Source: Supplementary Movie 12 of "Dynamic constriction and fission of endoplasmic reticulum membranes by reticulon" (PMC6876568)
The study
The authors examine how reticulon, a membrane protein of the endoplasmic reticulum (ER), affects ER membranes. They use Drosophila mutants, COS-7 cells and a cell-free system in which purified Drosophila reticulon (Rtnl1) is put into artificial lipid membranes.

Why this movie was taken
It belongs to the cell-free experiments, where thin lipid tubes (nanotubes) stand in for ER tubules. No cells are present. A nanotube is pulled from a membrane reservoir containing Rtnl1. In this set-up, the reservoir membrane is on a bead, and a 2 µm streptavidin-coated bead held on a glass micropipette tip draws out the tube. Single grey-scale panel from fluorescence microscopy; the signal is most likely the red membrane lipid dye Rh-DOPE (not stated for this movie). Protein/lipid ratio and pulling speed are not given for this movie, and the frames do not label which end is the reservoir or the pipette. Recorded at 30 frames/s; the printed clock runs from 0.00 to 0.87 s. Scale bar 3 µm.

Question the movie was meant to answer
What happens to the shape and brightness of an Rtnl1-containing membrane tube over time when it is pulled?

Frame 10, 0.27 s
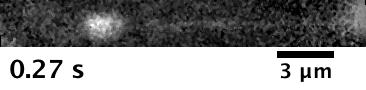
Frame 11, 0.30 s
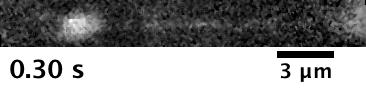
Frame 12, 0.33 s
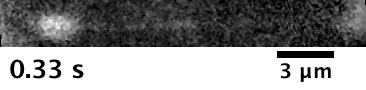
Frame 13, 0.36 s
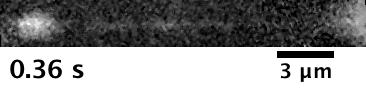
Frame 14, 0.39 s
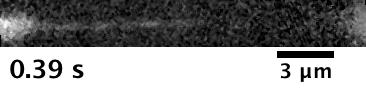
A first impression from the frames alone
Tube breaks while the bead is still pulling, and the bead-side piece sharpens before the bead itself does. Seen: at 0.36 s weak thread still shows beyond 10 µm behind the bead. At 0.39 s the thread is crisp and brighter for about 8 µm, then absent. In that frame the bead is still motion-blurred and advances about 1.1 µm; it looks sharp only from 0.42 s. Inference: a general refocus when the bead stops should sharpen bead and tube together, so the earlier brightening favours a real loss of tension by scission. This is the behaviour the experiment was built to test, so it is expected, but the order of events makes the case stronger.

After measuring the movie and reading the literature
Membrane tube snaps while still being pulled
An artificial membrane tube containing reticulon breaks while a bead is still pulling it, and the piece left on the bead shortens and brightens; the paper already reports the break, and the claimed order of sharpening does not strengthen the case.

The movie shows one membrane tube between a moving, membrane-coated bead on the left and a stationary glow on the right. The first reader proposed that the tube breaks while the bead is still pulling, and that the bead-side piece sharpens before the bead, which would favour true scission over refocusing. Three tests that would settle the cause cannot be run here: there is no force record for this tube, no protein-free movie and no faster recording.

The break during pulling is real in this tube. The bead's trailing edge moves 1.11 µm from frame 13 to 14 and 1.00 µm from 14 to 15, then stops. A free end is clear in frame 14, about 7 µm behind the bead, and travels to the bead long after it has stopped. Refocusing or fading cannot do that. Movie 13 also breaks while its bead moves, so this is 2 of 2 in-vitro movies.

Several measurements go against the details. The far part had already lost two thirds of its signal by frames 12-13 and is cleanly at zero only from frame 15. In frame 14 only the stretch beside the bead is brighter; the middle is unchanged and the tube is no narrower. Clear brightening comes one frame later.

The argument from order fails. The bead is smeared along the pulling direction, which is also the tube's direction, and such motion does not blur a parallel line. Bead width across the tube stays at about 1.0-1.2 µm, so nothing indicates refocusing. Scission rests on the retracting end. Loss of tension is a fair inference.

The remnant brightens two- to threefold as it shortens. Glare does not explain this, since the same measure ahead of the moving bead is about zero. Its total signal is not strictly kept: it rises by about 30% at frame 15 and then falls. Whether the tube thickens or crumples is unknown, and Movie 13 has no such remnant.

In Movie 12 the far side is lost first. In Movie 13 the bead side dims first, though its break point is inferred. The paper says fission is always near reservoirs at the tube ends, which covers both.

The paper calls this movie fission, shows force falling to zero in other tubes (Fig 5c) and reports 0 of 21 control tubes breaking at high speed. Endophilin and ESCRT-III tubes behave similarly, and a later article restates the reticulon case. The finding is expected and already reported; only small kinetic details of one tube are left.

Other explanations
1. Refocus when the bead stops (about 3%). For: bead edge sharpens from frame 15. Against: no narrowing of bead cross-width or tube at frame 14; refocus cannot move an end toward the bead for 10 frames.
2. Far part thins below detection or leaves focus, without a break (about 4%). For: far signal was already one third in frames 12-13; the paper reports thinner tube near reservoirs (Fig 5b). Against: the end retracts with the bead stationary, to a 2-3 µm stub.
3. Detachment at the far membrane rather than a cut in the tube: not separable; glow and noise hide that spot.
4. Mid-tube break with a short glow-side stub (about 25%). For: frame 14 x=280-310 z=2.6, gone in frame 15. Against: one window of six, in a patch with patterned noise.
5. Rupture through a pore versus hemifission: cannot be told from these frames. The paper argues for hemifission from conical-lipid data; a 2026 article says lysis may contribute.

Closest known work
PMC6876568 (source; passages and figures opened): same event, reported as fission during elongation near reservoirs. Differs only in lacking frame-level detail for Movie 12.
PMC5576516 (passages opened): endophilin-coated tubes break stochastically when extended, sooner at higher speed. Same friction-driven class; different, scaffold-forming protein; no remnant-brightness measurement in the passages read.
PMC9303997 (passages opened): CHMP1B-IST1 tubes sever when pulled at 3 µm/s while bare membranes pulled above 25 µm/s do not. Same logic, different protein.
PMC12778047 (passages opened): review-type article that restates the Rtnl1 result as friction-driven scission and notes hemifission and lysis may both contribute. No new movie data on this in the passages read.
Left as new: only the unmeasured shortening and brightening of one remnant.

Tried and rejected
Constant total lipid in the remnant: the product in a check looked constant, but summing from 10, 15 or 25 px off the bead gives a rise of about 30% at 14→15 and a later fall; with 25 px excluded it is 37% below frame 13 by frame 23 (excluding a fixed strip also removes more of a short remnant). Claim narrowed.
Tube end before frame 14: fits not decisive. Narrowing of the tube at frame 14: none. Glow-side stub in frame 14: one window at z=2.6, not claimed. First off-axis null was badly placed and noisy; replaced by the empty post-break frames. Bead centroid is biased by cropping in frame 14; edge position used. Movie 13 break at the bead side: tube near the bead dims 154→74 one frame before the break while x=350-400 does not (287→329), but the near window is affected by bead movement and the whole measured tube is gone in one frame; a faint right-hand stub is visible in Fig 5b's last row but not in my x=400-440 measurement (13), so the side is inferred. Search for tube retraction after scission: nothing relevant; a dynamin-fission search gave only other proteins.

